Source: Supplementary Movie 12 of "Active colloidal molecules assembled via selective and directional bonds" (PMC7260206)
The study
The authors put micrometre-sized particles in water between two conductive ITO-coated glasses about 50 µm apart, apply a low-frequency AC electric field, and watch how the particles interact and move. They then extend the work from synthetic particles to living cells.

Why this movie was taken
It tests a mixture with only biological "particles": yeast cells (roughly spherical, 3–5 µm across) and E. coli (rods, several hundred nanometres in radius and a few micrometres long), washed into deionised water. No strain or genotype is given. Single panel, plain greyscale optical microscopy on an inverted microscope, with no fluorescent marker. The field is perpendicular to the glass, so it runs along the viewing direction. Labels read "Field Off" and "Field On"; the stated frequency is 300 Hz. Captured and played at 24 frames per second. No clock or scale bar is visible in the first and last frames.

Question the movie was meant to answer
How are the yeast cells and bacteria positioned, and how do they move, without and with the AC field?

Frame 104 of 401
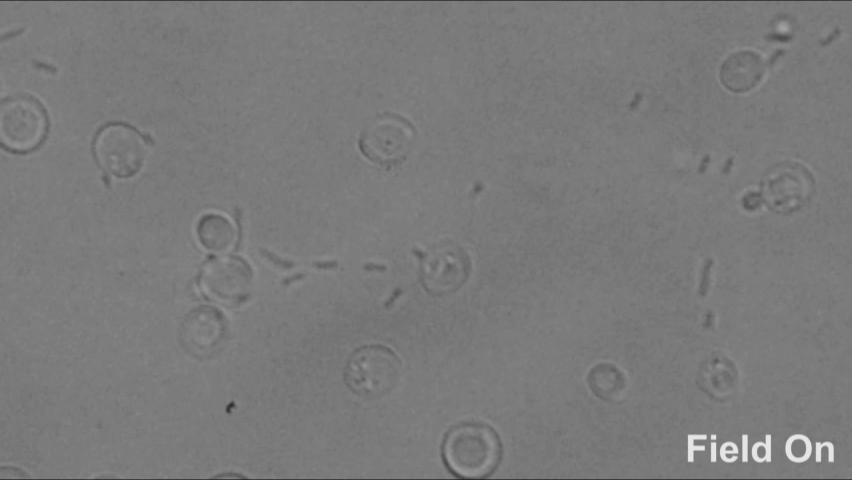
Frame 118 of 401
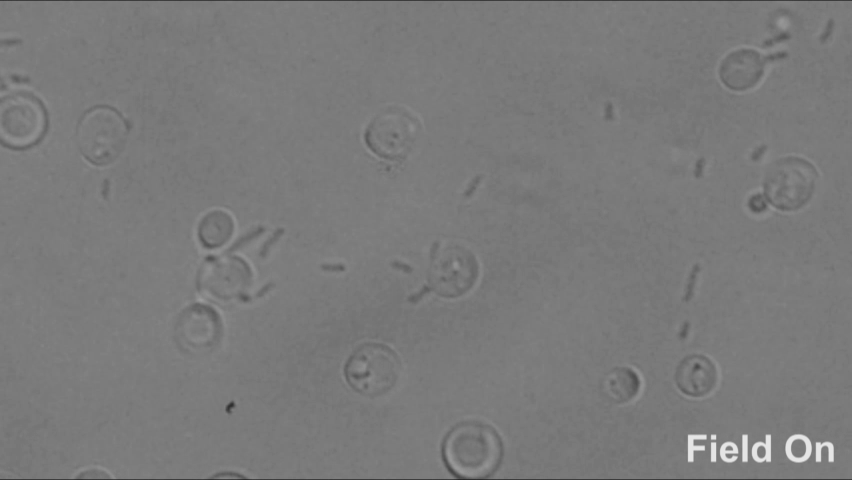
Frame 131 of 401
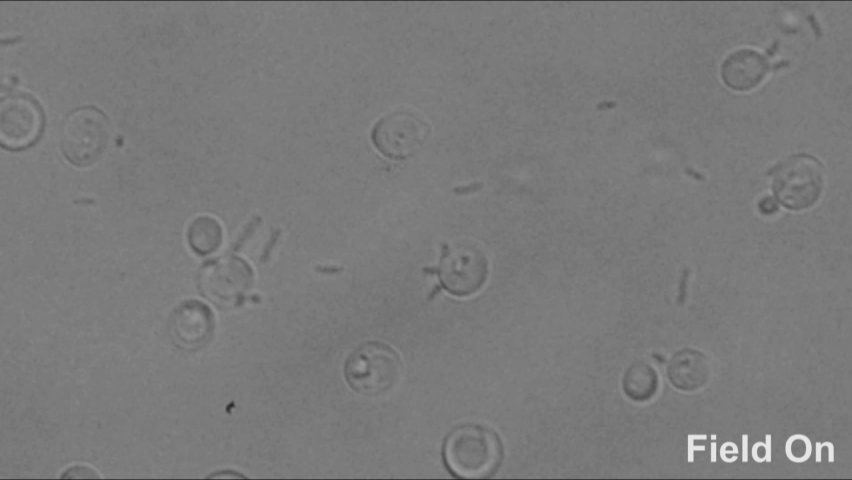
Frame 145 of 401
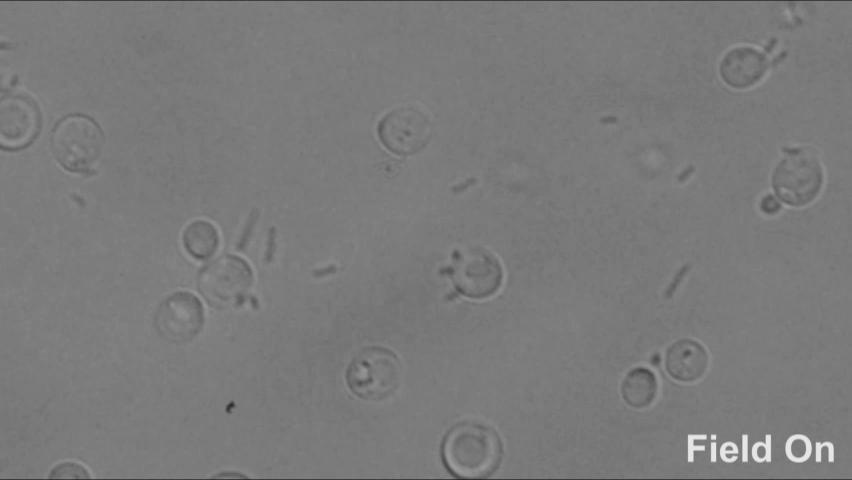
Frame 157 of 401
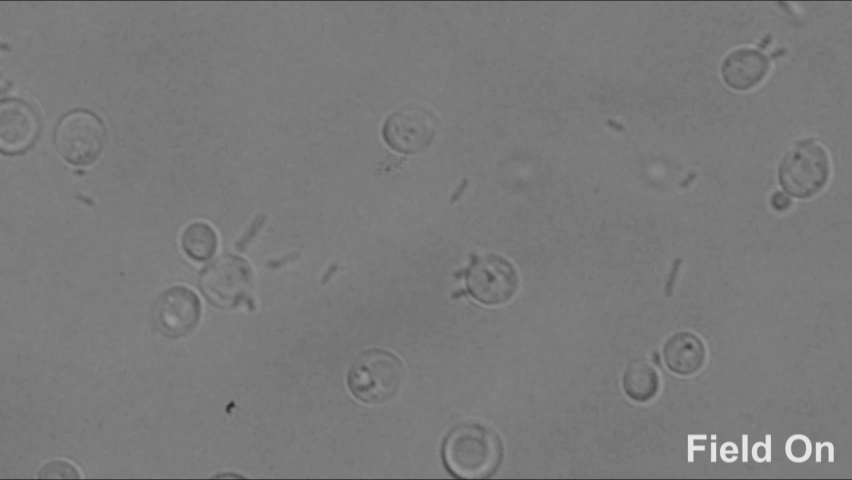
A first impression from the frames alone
A long rod approaches, then hovers at a set distance instead of docking. In the close-ups, the long rod's centre goes from more than two yeast diameters from the larger yeast's centre to about 1.4 diameters by roughly frames 297-316. It then stays near that distance for over 3 s without touching. It also turns from pointing toward the yeast to lying oblique or nearly side-on. Nearby shorter rods do reach yeast edges. The trio's long rod likewise stays loose. Inference: long cells, perhaps predivisional, may have a stand-off where inward flow balances dipole repulsion, so capture could depend on length. The central yeast's competing inflow may also hold it off.

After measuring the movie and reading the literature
One long bacterium hovers beside yeast without docking
In an alternating electric field, one long E. coli cell comes near a yeast cell and then stays about 3 micrometres from its edge for roughly nine seconds without attaching, but this is a single cell, an even longer one reaches yeast, and the movie does not show that length is the reason.

Tests that would settle the cause - docking against rod length around isolated yeast, gap against field, and local flow - cannot be run on these movies. What follows is one cell.

In a field that makes E. coli lie flat, one long cell above the lower-right yeast pair comes nearer and stops short. It was followed in all 328 frames. Its centre goes from 2.5 yeast diameters away with the field off to about 1.25 at the end. The distance from yeast edge to the nearest part of the rod falls from 76 to about 34 pixels by frames 149-163, then stays near 31 pixels, roughly 3 micrometres, from frame 180 to the end, about nine seconds. The approach had already begun before the field label changed.

Two corrections to the first reader follow. The stand-off starts well before frame 297. The later fall in centre distance is mostly the rod turning from end-on to side-on; the surface gap hardly depends on angle.

Whether the distance is truly preferred is uncertain. The gap varies less than free diffusion predicts over frames 180-401 (p about 0.002), but not clearly over 290-401 (p about 0.07), and centre distance over 180-401 is no tighter than chance (p about 0.32). The start frames were chosen after seeing the trace, and the rod does not measurably follow the yeast's movements.

Length control is not supported. Of three long rods, one stands far off. The longest repeatedly comes to near contact; another, close in length to the hovering cell, has a gap one third to two thirds as wide. A short rod also pauses for about 2.5 seconds near the bottom yeast before moving closer. In favour of length, none of the three long rods is stably docked while several short rods are; three cells cannot decide.

The most economical reading uses parts already in the source paper: inward flow, dipolar repulsion of ligands that do not fit beneath the particle, and weak bonds to yeast. The paper reports loose partners and particles that nearly stop about 2.5 micrometres from a crowded sphere. That these forces set this gap is untested, and this yeast is bare on the rod's side, unlike the paper's case. The central yeast is still 83-151 pixels away when the gap levels off, so it probably did not start the pause.

Fig. 6c shows only the central yeast; the hovering rod is not described. Movie 10 could not decide the matter, and searches found no study of bacterial length in this kind of capture. What remains new is a single bacterium pausing at a distance, a new example of known physics.

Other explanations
1. No preferred distance: slow wandering caught before docking. About 25%. For: late gap test p about 0.07, centre-distance test p about 0.32, last block 27 px, clip ends at 401. Against: gap 180-401 p about 0.002 (start frame chosen afterwards).
2. Central yeast's competing inflow or repulsion as the main cause. About 15%. For: its gap to L is about 30-48 px late on, as close as the larger yeast's. Against: at 149-208 when the gap levels off, it is still 83-151 px away.
3. Length-dependent stand-off (first reader). About 5%. For: none of the 3 long rods is stably docked, while several rods of about 20 px dock (seen; docked fraction was not counted). Against: T1 and T2 above; a rod of about 25 px pauses at 55-62 px centre distance from the bottom yeast in frames 300-360 before reaching 47 px (yeast position taken as fixed, and the track before frame 300 jumps, so only 300 onward is used).
4. Different height above the glass, adhesion, tracking error, splice. About 5% together. Adhesion is excluded by about 45 px of movement and turning; no splice after the title in frame differences (print truncated near the end); height cannot be checked.

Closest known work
Nearest: PMC7260206 (source, opened). Same: flow-driven attraction against dipolar repulsion, loose bonds, near-stop at about 2.5 um. Different: those stops are for spheres or patchy particles. Left as new: one lying E. coli that stays about 3 um from a yeast cell for about 9 s while turning side-on.
PMC11440515 (opened, passages): colloidal molecules in an AC field from attraction against dipolar repulsion; attraction is chemical, repulsion is between ligands, no cells.
PMC11775524 (opened, passages): interaction forces against separation in an AC field; no cells.
PMC9866174 (abstract only): metal colloids near a post, dipole repulsion and electro-osmotic flow.
No paper on bacterial length in such capture appeared in 6 searches, which cover only openly licensed titles and abstracts.

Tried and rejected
First rod tracker lost the cell; a second with a tight area cap dropped frames; the third is used. Tested: adhesion, splicing, co-movement with the yeast (none found), free diffusion in four versions with mixed results. Single-frame table of rod length against gap at frames 200, 300, 400 shows short rods both docked and far from yeast; docking fraction by length was not computed because docked rods merge with yeast outlines. Movie 10 length comparison is uninformative. MOESM6 proved to be the tracer-flow movie, not the loose-bond movie. An 18-px rod stays about 28 px from the upper-left yeast, but another rod lies between them. Two short rods far from yeast (over 100 px gap) stay undocked throughout.

